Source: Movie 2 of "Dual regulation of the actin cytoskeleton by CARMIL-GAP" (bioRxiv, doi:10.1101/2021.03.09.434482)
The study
CARMIL proteins are scaffolds that bind Capping Protein, which caps actin filament ends. CARMIL-GAP also carries a sequence resembling a GAP domain for Rho-family GTPases. The authors made Dictyostelium (AX3) cells lacking it and tested actin-based processes, including phagocytosis and cell movement.

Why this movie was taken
It is an example from the yeast phagocytosis assay, showing a CARMIL-GAP null cell (knockout line M1). Amoebae were mixed 1:5 with heat-killed budding yeast labelled with TRITC, in HL5 medium at 20 °C. Single panel: DIC in grey, with TRITC fluorescence in red marking the yeast; the amoeba carries no stated fluorescent label. Confocal microscope, 40x objective. In the assay, time zero was contact between cell and yeast. The legend gives one image every 5 s for 2 min, but the printed clock runs from 00:00 to 05:00 (apparently min:s) and the file has 95 frames, so the exact interval is unsure. No scale bar is visible.

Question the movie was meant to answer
What happens between this knockout cell and a yeast particle over time?

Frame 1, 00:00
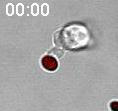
A *Dictyostelium* amoeba lacking CARMIL-GAP has just touched a heat-killed yeast, and its first contact is through a small protrusion, not the cell body. This cell is a professional phagocyte. In wild-type amoebae, surface receptors bind a particle and Rac-family GTPases drive branched actin assembly through Arp2/3, so that a cup of membrane climbs around the particle, closes, and pulls it inside. Capping Protein limits filament growth and keeps the network short and pushing, while GAPs switch Rac off. CARMIL-GAP could link both controls, so the experiment asks whether a cell without it can still build and close a cup around a large, stiff, oval target.

Here the thick, granular body, holding the organelles, sits back from the yeast. Thin, clear cytoplasm spreads from the side facing it, and one lobe reaches the particle. Its lack of granules suggests an actin-rich pseudopod, though actin is unlabelled and a bleb is possible. The TRITC-labelled yeast is still outside: the lobe meets only one flank, and no arms of membrane are visible along its sides. So adhesion may have begun, but engulfment has not visibly started. A second yeast lies well out of reach.

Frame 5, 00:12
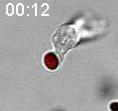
The knockout cell has moved from simple contact to the beginning of a cup, but on one side only. From the contact lobe it has pushed a thin, tapering arm along the yeast's flank. The arm grows over several seconds and follows the particle's surface, which fits actin polymerisation guided by adhesion better than a bleb, which usually rounds up within a second or so. No matching arm is visible on the opposite flank, so the TRITC-labelled yeast is still outside. The yeast swings by about 40°, bringing its long axis closer to the cell's own, and shifts toward the cell by about a seventh of its length. It had been held broadside and is now being turned toward end-on, so it is probably attached and under a gentle pull.

The cell also commits its body: granular cytoplasm spreads into the flattened front and reaches the base of the arm, while the rear stretches away out of focus, probably lifted off the surface. Rear myosin II contraction could drive this flow. So losing CARMIL-GAP does not prevent attachment or early protrusion here; whether the cup can close is untested.

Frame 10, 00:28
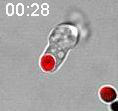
The knockout cell now builds the cup by advancing its front along both flanks of the yeast, one after the other. Between 00:12 and 00:19 the arm itself hardly grows, but the cell edge on the opposite flank moves up and fills the notch beside the particle. From 00:22 the arm widens in turn and reaches the yeast's far end. Together these steps turn the narrow neck into a broad sleeve, about 60% wider by 00:28. The yeast moves away from the cell body by about a quarter of its length, more than cancelling its first inward shift. Extension, probably Arp2/3-driven actin growth, is therefore doing most of the work, rather than a sustained pull. The TRITC-labelled yeast looks rounder and brighter, which may only reflect tilt or focus. Its outermost side could be bare or covered by thin membrane, so closure is unproven.

Behind the cup, the raised rear shrinks as cytoplasm probably shifts forward, and a round, clear vacuole, perhaps contractile or endocytic, enters the sleeve. In this cell, losing CARMIL-GAP does not stop the cup advancing around a large target.

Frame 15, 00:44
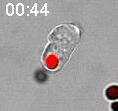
The knockout cell has surrounded the yeast in this optical plane. At 00:28 the TRITC-labelled yeast lay flush with the cell's outer edge, but from about 00:38 the cell outline runs outside it, leaving a thin clear rim around its far end and a widening gap along its outer flank. The yeast also shifts slightly inward, as expected if the cup lips have met and actin is loosening around a new phagosome.

This does not show that the membrane has sealed. A wild-type cell filmed in the same assay also held a yeast inside a continuous outline for most of a minute and then let it go, so a deep, still-open cup can look like this. In other axenic *Dictyostelium*, successful uptake of TRITC-labelled yeast took about two and a half minutes from contact, and about a fifth of attempts failed after a cup had formed (PMC7416115).

The rear catches up: its raised, out-of-focus tail retracts almost completely by 00:38, and granular cytoplasm fills the sleeve beside the yeast, probably driven by myosin II contraction. The clear vacuole is lost from view, through discharge or movement out of plane. So this cell can extend a cup right round a yeast without CARMIL-GAP, within roughly 40 seconds of contact. Another particle, probably a yeast, drifts in out of focus; attachment is not evident.

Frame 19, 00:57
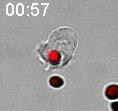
The knockout cell now draws the yeast inward and rounds up, which strengthens the case that the particle is inside. The TRITC-labelled yeast moves back from the cell's tip and well away from its outer flank. By 00:57 granular cytoplasm lies between it and that flank, as expected for a phagosome freed from its cortical actin and carried inward by cytoplasmic flow or microtubule motors. The elongated sleeve shortens and widens as the rear comes forward, probably through cortical myosin II contraction.

From 00:48, small, clear projections appear along the outer flank, and by 00:54 they cluster there and near the tip. They are probably actin-driven ruffles or filopodia, perhaps reusing actin released from the cup. Excess Rac activity without the GAP is possible, but one cell cannot show it.

The second particle is a yeast that settles through focus beside the tip without being captured. Its TRITC signal rises and falls as it sinks, so the engulfed yeast's dimming more likely reflects height or tilt than digestion.

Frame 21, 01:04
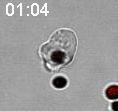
The knockout cell carries the yeast deeper while pushing a new front out of the same end. The yeast shifts inward from the outer flank and nearly loses its TRITC signal within about 7 s. That is too fast for digestion, and the free yeast beside the tip also goes dark while a distant one stays lit, so bleaching is unlikely. The engulfed yeast's blurred outline suggests that the phagosome is moving or rolling out of the confocal plane, as would be expected if it is free in the cytoplasm.

The ruffled outer flank smooths into a rounded lobe, so those projections were short-lived. At the tip, a small clear protrusion widens into a thin, granule-free lobe that narrows the gap to the second yeast. It is probably an actin-driven pseudopod or ruffle, but with no clear contact it is not yet a second cup. Without CARMIL-GAP, this cell can evidently start new protrusions within seconds of apparent uptake.

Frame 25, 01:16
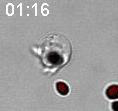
The knockout cell contracts into a compact, rounded body while pushing out short protrusions in two places. Its rear edge draws in toward the yeast, probably through cortical myosin II tension. From 01:10 a new clear projection grows from the outer flank, and the lobe at the tip persists without lengthening much. Both look bright and blurred, so they may be actin-driven ruffles lifted off the surface. Axenic strains like AX3 in HL5 also make such ruffles as macropinocytic cups, so they need not reflect excess Rac activity.

The engulfed yeast moves with the cell body and stays near the front rather than going deeper. Its TRITC signal flares at 01:10 and fades again within about 3 s, which confirms that the earlier dimming was tilt or height, not digestion or bleaching.

The second yeast turns freely and drifts away from the tip, so the cell has not captured it and the lobe has not become a second cup.

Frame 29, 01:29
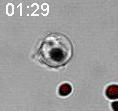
The knockout cell withdraws its protrusions, rounds up almost completely, then starts pushing out again. The projection on its outer flank and the lobe at its tip shrink from 01:20, and by 01:26 the cell has a nearly smooth, circular outline. Actin in the protrusions has probably disassembled while myosin II-driven cortical tension pulled the surface round; weaker adhesion to the glass could also contribute.

The yeast now shifts away from the tip, and cytoplasm separates it from the cell edge all round. This fits a closed phagosome inside the cell but does not prove one, because a yeast that a wild-type cell later released was also ringed by cytoplasm at a similar stage. Rounding may have carried the particle there without motor transport.

From 01:26 a thin, clear fringe appears on the outer flank, and by 01:29 it is wider and reaches around toward the tip. It is probably a new actin-rich lamella or ruffle, so the rounding looks like a pause rather than a loss of motility. The second yeast remains free, with no protrusion reaching it.

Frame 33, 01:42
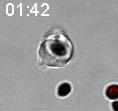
The knockout cell ends its pause and spreads again, while raising a new protrusion at the opposite end. The fringe on its outer flank widens by 01:32 into a thin, triangular lamella, then folds back toward the body. By 01:42 granular cytoplasm fills this flank and the tip, so the cell has probably absorbed the lamella into a flatter, more spread body as adhesion to the glass returns.

From 01:36 a blurred projection rises at the former rear, away from the second yeast, and enlarges over about 6 s. That gradual growth fits an actin-driven ruffle or macropinocytic cup lifted above the focal plane, though a bleb cannot be excluded. The cell may be losing its old polarity, but no net migration is evident yet.

The engulfed yeast turns and moves further from the tip, its oval outline now clear, as expected for a particle in a mobile phagosome. The free yeast also turns, and its TRITC signal fades, without capture.

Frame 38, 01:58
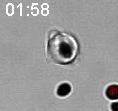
The knockout cell pulls in its spread flank, rounds up again and shifts its body about a fifth of a cell diameter away from that flank. The ruffle at its former rear shrinks by 01:48. The outer flank narrows to a pointed corner toward the tip, probably a lingering adhesion, which retracts after 01:52 as granular cytoplasm moves into the body. Cortical myosin II contraction probably drives this, so the spreading at 01:42 was brief.

As the cell rounds, a clear, dome-shaped bulge appears between the former rear and the outer flank within about 3 s, with a dark arc across its base. That fits a bleb, where pressure lifts membrane off the cortex and leaves the old cortex behind, but a ruffle closing into a macropinocytic cup could look similar.

The engulfed yeast turns and travels with the body toward its inner side, still ringed by cytoplasm, so the phagosome is apparently retained. The free yeast remains uncaptured.

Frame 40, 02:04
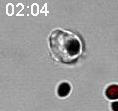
The knockout cell absorbs the dome-shaped bulge into its body and stretches from a round to an oval shape. At 02:01 the dark arc still crosses the base of the bulge. By 02:04 the arc is broken and faint, textured cytoplasm lies behind it, and the bulge's edge runs smoothly into the cell outline. This favours a bleb: in other *Dictyostelium* cells, the actin cortex left behind by a bleb disassembles within seconds while a new one forms under the membrane. A bright patch remains there, so a small macropinosome is not excluded.

The yeast moves the other way, to the inner side, until only a thin rim separates it from the cell edge. Granules and bright vesicles now fill the space on its outer side. Cytoplasmic flow or cortical squeezing probably pushed the large phagosome aside. The cell edge stays continuous around it, so there is no sign of expulsion. The free yeast turns but remains uncaptured.

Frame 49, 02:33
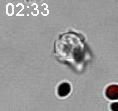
The knockout cell builds a new front on its inner side, beside the engulfed yeast, and withdraws the opposite end. A small spike appears there by 02:08, lengthens by 02:14, then broadens by 02:20 while a second projection rises toward the tip. By 02:33 they form a wide, two-peaked protrusion. Growth over about 20 s favours an actin-driven ruffle over a bleb. Its blur suggests that it is lifted off the glass, and the two peaks could be the lips of a macropinocytic cup, though no closure is visible.

The outer flank draws in, probably through myosin II contraction, and the body shifts toward the new front. Small knobs along the former rear at 02:33 may be membrane folds or fine ruffles.

The yeast's TRITC signal flickers weakly at 02:08 and is gone by 02:11; its outline then narrows, pales and blurs. The free yeast looked similarly grey and blurred while it was still sinking from above, so the phagosome is probably turning and rising out of the focal plane with the lifted front. It stays within the cell, with no sign of expulsion. A smooth grey disc, possibly the nucleus or a vacuole, comes into view beside it. The free yeast remains uncaptured.

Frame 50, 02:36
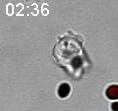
The knockout cell now drives its contents forward into the two-peaked front, stretching along one axis. In about 3 s both peaks advance by roughly a fifth of a cell diameter. The yeast, the grey disc and the granules behind it shift the same way, though by different amounts. This shared movement suggests bulk cytoplasmic flow, probably pushed by myosin II contraction at the rear, rather than motor transport of the phagosome alone.

At the rear, the granular cytoplasm pulls away from a cell edge that barely moves, leaving a clear, bumpy rim outside a dark arc. The knobs seen at 02:33 may therefore be slack membrane folding as the rear empties, or small blebs lifting off the cortex.

The yeast regains a sharp, rounder outline at the base of the peaks, consistent with turning or a height change, and remains inside. The lower peak nears the free yeast, but contact is not evident.

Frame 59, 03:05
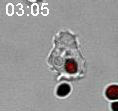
The knockout cell settles and flattens onto the glass, then merges its two-peaked front into one broad ruffle facing the free yeast. From 02:40 its outline and granules sharpen as the round body becomes pear-shaped: the front half widens while the rear narrows but hardly advances, so the cell spreads more than it migrates. Renewed adhesion and actin-driven spreading probably cause this. The peaks shrink to short spikes by 02:46, and by 03:05 a thick ridge spans the front, probably an actin-rich ruffle.

One spike reaches the free yeast's edge at 02:40–02:43, and just then the yeast turns by about 35° without leaving its place, then keeps its new tilt. It had barely turned in the preceding half minute, so the cell has very probably touched and nudged it. No membrane climbs its sides, though, so contact has not started a second cup.

The engulfed yeast stays surrounded by cytoplasm. Its TRITC signal returns as the cell flattens and fades after 02:56, fitting movement through the focal plane. The grey disc resolves into a ringed body of fairly steady size with an inner structure, favouring the nucleus over a contractile vacuole.

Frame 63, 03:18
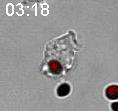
The knockout cell loses its single front and begins protruding from the opposite end. The broad ruffle facing the free yeast nearly touches it at 03:12, then narrows and draws back without forming a cup. Meanwhile, a spike at a rear corner becomes a knob by 03:12, and by 03:18 a clear fold links it to a second point along the same flank. This gradual growth fits actin-driven ruffling. The rear edge between the knob and the other flank pulls straight, suggesting cortical tension, perhaps held by an adhesion.

The engulfed yeast slides toward the flank that held the ringed body and ends close to the front edge, under a thin rim. It remains inside, and its TRITC signal dips and recovers, as before. Granules fill the rear as cytoplasm rearranges.

The ringed body blurs and disappears after 03:08. A nucleus leaving the focal plane could explain this, but vacuole discharge cannot be excluded, so my earlier preference for the nucleus is less secure.

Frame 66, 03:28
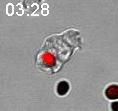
The knockout cell has reversed its polarity, turning the fold at its former rear into a broad new front that points away from the free yeast. The fold opens into a wide lobe by 03:21, and by 03:28 textured cytoplasm fills it, with a ragged outer edge. Probably actin-driven ruffling opened the lobe and cytoplasm then flowed in, stretching the cell along one axis.

The old front shuts down. At 03:21 a fine projection still reaches the free yeast's edge, and between 03:18 and 03:21 that yeast jerks toward the cell by about an eighth of its length and turns, while another settled yeast nearby stays still. The retracting projection had therefore probably stuck to it and tugged it. The tether has gone by 03:24, and the yeast stays where it was left, so adhesion was brief or weak and led to no cup. The knobbed margin becomes a smooth, rounded pocket, which by 03:28 has drawn back.

The engulfed yeast moves back from the old front, with clear cytoplasm now around it, and a shallow notch marks its pocket off from the body. The cell's outline remains continuous around it, as expected for a retained phagosome. Its TRITC signal rises by 03:21 and stays high, so the particle has probably moved into focus.

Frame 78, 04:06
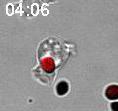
The knockout cell flips its polarity again, so the reversal I described at 03:28 was brief. The front pointing away from the free yeast stays broad until 03:47, then tapers by 03:53 and collapses into a small knobbed tuft by 04:06. That fits myosin II-driven retraction that leaves surplus membrane folded at a new rear.

Before that front collapses, a thin, blurred projection emerges by 03:40 from the pocket holding the engulfed yeast. It broadens over about 25 s into a granule-free fan with a sharp curved edge, fitting an actin-driven lamella or ruffle better than a bleb. Two competing fronts therefore coexist briefly, as also occurs in normal *Dictyostelium*.

The yeast moves back toward this new front and lodges at the fan's base, while organelles stay behind it. It remains inside the cell's outline, and the fan extends past it, so this is not expulsion. The fan comes close to the free yeast, but no cup forms around it.

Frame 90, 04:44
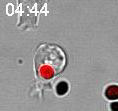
The knockout cell shifts its body toward the front at the engulfed yeast's end, then stops advancing. The tuft at the opposite end shrinks from 04:06, and as it does so the rear advances by about a fifth of a cell diameter, almost all of it by 04:19. The yeast moves forward with it. By 04:25 the tuft has merged into the body, and by 04:32 that end is a smooth, rounded rear. Myosin II-driven cortical tension probably pulls the rear in and takes back the surplus membrane. One of the two competing fronts has won for now, but the body gains little more ground after that.

The front keeps remodelling. Its angular fan smooths into a clear lobe by 04:32, then breaks up after 04:38 into blurred folds and spikes, probably actin-driven ruffles lifting off the glass. Its edge comes right up to the free yeast, perhaps touching it, but that yeast neither moves nor turns and no membrane climbs around it.

The engulfed yeast stays just behind these ruffles. Its outline remains close to round, and its TRITC signal strengthens after 04:22, consistent with movement into focus. There is still no sign of expulsion. A neighbouring amoeba also extends ruffled protrusions into view.

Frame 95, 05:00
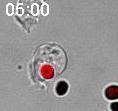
The knockout cell stalls instead of migrating. Its ruffles ahead of the engulfed yeast thin to one curved fold by 04:54 and draw in, while the body becomes nearly circular without advancing further. Actin disassembly in the ruffles and cortical myosin II tension probably explain this. From about 04:57 a thin, clear fringe appears on the flank away from the free yeast, and by 05:00 it wraps around toward the shrinking fold. This is probably a new actin-driven ruffle or lamella, again shifting the site of protrusion.

The engulfed yeast barely moves and keeps a strong TRITC signal, with the cell outline continuing around it. The free yeast is still uncaptured.

This cell therefore surrounds one yeast within roughly 40 seconds of contact and keeps it for over four minutes through rounding, reversals and cytoplasmic flow, without CARMIL-GAP. That retention is the best sign that the phagosome sealed: a wild-type cell in the same assay surrounded a yeast just as quickly but had pushed it out by about two minutes. One cell of each kind cannot show whether uptake is slower, faster or more reliable than normal, or whether the changeable polarity is unusual.

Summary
A *Dictyostelium* amoeba eats by pushing an actin-driven cup around a particle until the membrane closes and forms a phagosome. Rac and Arp2/3 normally build the cup, and Capping Protein keeps its filaments short. None of these is labelled here. This CARMIL-GAP null cell touches the TRITC-labelled yeast through a small lobe at 00:00, extends a thin arm along one flank by 00:12, and swings the yeast about 40° toward end-on. The opposite flank fills in by 00:19, then the arm widens, making a sleeve by 00:28. From about 00:38 the cell outline lies outside the yeast, and by 01:04 cytoplasm surrounds it.

The cell then rounds up, and from 01:29 it alternates between spreading and rounding. It makes a probable bleb at 01:58, builds a two-peaked front by 02:33, reverses polarity by 03:28, reverses again by 04:06, advances about a fifth of its diameter by 04:19, and ends rounded with a fresh fringe at 05:00. The yeast moves about with the cytoplasm but apparently stays inside. Its fluctuating TRITC signal mostly follows height, tilt and focus.

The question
The knockout cell binds the yeast, builds a cup, surrounds the particle within roughly 40 s of contact on the printed clock (about 60 s if frames are 5 s apart), and keeps it to the end. The authors' legend calls this a successful uptake. The surrounding outline alone would not prove it: in the companion wild-type movie, which the legend calls a failure, a yeast lies inside the cell outline from about 00:38 until after 01:30 and is outside by 02:08. The stronger evidence here is retention for over four minutes while the cell rounds, reverses and moves the yeast about. A single optical plane without a membrane marker cannot show the moment of sealing.

This cell shows that CARMIL-GAP is not absolutely required for uptake. One knockout success and one wild-type failure say nothing about rates, since axenic wild-type cells in other work failed in about 22% of yeast uptakes and needed about 147 s to complete the rest (PMC7416115). Whether loss of CARMIL-GAP alters speed or success needs many cells.

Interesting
1. The cup advances on alternate flanks: arm first, then the opposite side (00:12–00:19), then the arm again (00:22–00:28). The yeast turns toward end-on, is drawn in slightly, then pushed out. Local adhesion or particle shape could set this order. I am fairly sure of the sequence, not of its cause. Volume imaging of LimE and active-Rac reporters in wild-type, null and rescued cells would test it.

2. The second yeast is touched but never engulfed. It turns about 35° as a spike reaches it (02:40–02:43) and jerks toward the cell as a projection retracts (03:21), so contact is very probable. Adhesion may be too brief, or recent uptake may reduce the receptors, membrane or actin available. Presenting yeast by micropipette to fed and unfed cells of both genotypes would separate these explanations.

3. After uptake, fronts compete and polarity flips within tens of seconds (03:18–04:06). Excess Rac activity, the bulky phagosome, or normal macropinocytic ruffling could each explain this. The flips are clear, their cause unknown. Tracking fronts in wild-type, null and GAP-dead rescued cells, with and without a yeast inside, would test it.

